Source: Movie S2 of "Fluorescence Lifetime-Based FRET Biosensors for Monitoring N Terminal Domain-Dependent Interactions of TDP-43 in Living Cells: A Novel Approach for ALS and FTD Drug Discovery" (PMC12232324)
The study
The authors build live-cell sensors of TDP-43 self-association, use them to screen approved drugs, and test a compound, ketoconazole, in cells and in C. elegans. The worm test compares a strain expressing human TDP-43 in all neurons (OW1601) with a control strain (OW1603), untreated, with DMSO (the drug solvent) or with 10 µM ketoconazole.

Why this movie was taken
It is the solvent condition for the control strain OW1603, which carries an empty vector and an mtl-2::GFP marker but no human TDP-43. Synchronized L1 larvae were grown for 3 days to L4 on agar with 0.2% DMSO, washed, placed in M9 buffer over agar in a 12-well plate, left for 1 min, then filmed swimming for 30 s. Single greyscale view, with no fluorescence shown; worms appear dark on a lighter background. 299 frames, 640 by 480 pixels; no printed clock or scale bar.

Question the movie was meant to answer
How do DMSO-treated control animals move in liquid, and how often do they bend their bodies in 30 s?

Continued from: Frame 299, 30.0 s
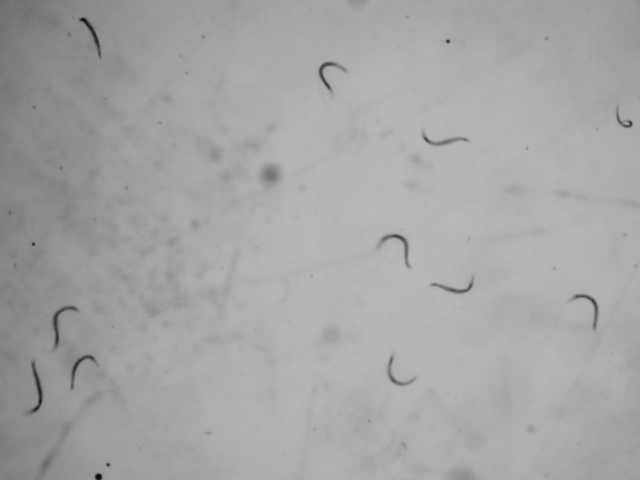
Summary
Each control worm swims by contracting its dorsal and ventral body-wall muscles in turn. In C. elegans generally, excitatory and inhibitory motor neurons set this alternation and stretch feedback helps pass bends along the body; the movie shows only the resulting movement. Worms are already curved at 0.0 s and visibly reverse their bends by 3.6 s. By 5.0 s, bends run backward along a forward-creeping animal, taking about half a second from head to tail. The rhythm continues to 30.0 s, mostly at 0.8 to 1.3 s per cycle, with no general decline.

Alternation is often interrupted by deep turns, when one side stays contracted and the body curls before leaving along a new axis (lower-right swimmer at 8.3 s, three worms near 14.4 s, central worm at 8.9, 18.2 and 20.1 s). At about 23.0 s the central worm reverses the direction of its body wave and probably swims backward to the end. Stroke depth also waxes and wanes, sometimes perhaps only through body roll. Two worms cross from about 10.5 s and separate around 18.4 s, beating throughout, at about 1.3 and 0.95 s per cycle between 15 and 17.6 s. One later slows to about 1.6 s per cycle near 26 s, then partly recovers by 29.0 s.

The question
Largely answered. DMSO-treated controls swim vigorously, with deep alternating bends and frequent turns, and all stay mobile (for example 3.6, 10.0, 20.3 and 30.0 s). Five animals followed for all or nearly all of the 30 s made about 20 to 30 full cycles, or 41 to 60 bends counting each side; all usable tracks average 0.87 cycles per second. Counted the same way, the untreated control movie gives about 0.8 cycles per second and the DMSO-treated TDP-43 movie about 0.2. So DMSO causes no obvious slowing of controls, and the TDP-43 strain is much slower in the same solvent. This rests on one movie per group, with some tracks broken by crowding, so small solvent effects cannot be judged; this movie says nothing about ketoconazole.

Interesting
First, the central worm switches from waves starting at one end to waves starting at the other (23.0 to 30.0 s), slows to 1.3 to 1.7 s per cycle and slips the other way. I am confident of the wave reversal, fairly sure that it means backward swimming. In C. elegans, A-class motor neurons are the oscillators for backward movement (PMC5780044); calcium imaging of A- and B-class neurons would test the switch. Bend counts cannot see it, since both directions count alike.

Second, deep turns seem to grow from ordinary half-strokes, and the worms that turn repeatedly nearly always curl to the same side of their own body (for example 6.6 and 14.4 s, 8.3 and 14.4 s, 19.7, 26.8 and 28.5 s). Turning may be a prolonged, probably ventral, phase of the rhythm. Confidence is moderate, because the ventral side is not visible. Marking the ventral side, for example by the vulva, and silencing head motor neurons would test it.

Third, the upper-left worm bends mainly to one side from about 15 to 23 s, then mainly to the other from about 25 s. This switch argues against a fixed motor asymmetry and favours steering or body roll, with low confidence between the two; two-angle imaging would separate them. One neighbour's cycle also lengthens from about 1.0 to 1.6 s and partly recovers while its strokes stay deep (24.5 to 29.0 s), so tempo can change without loss of strength.

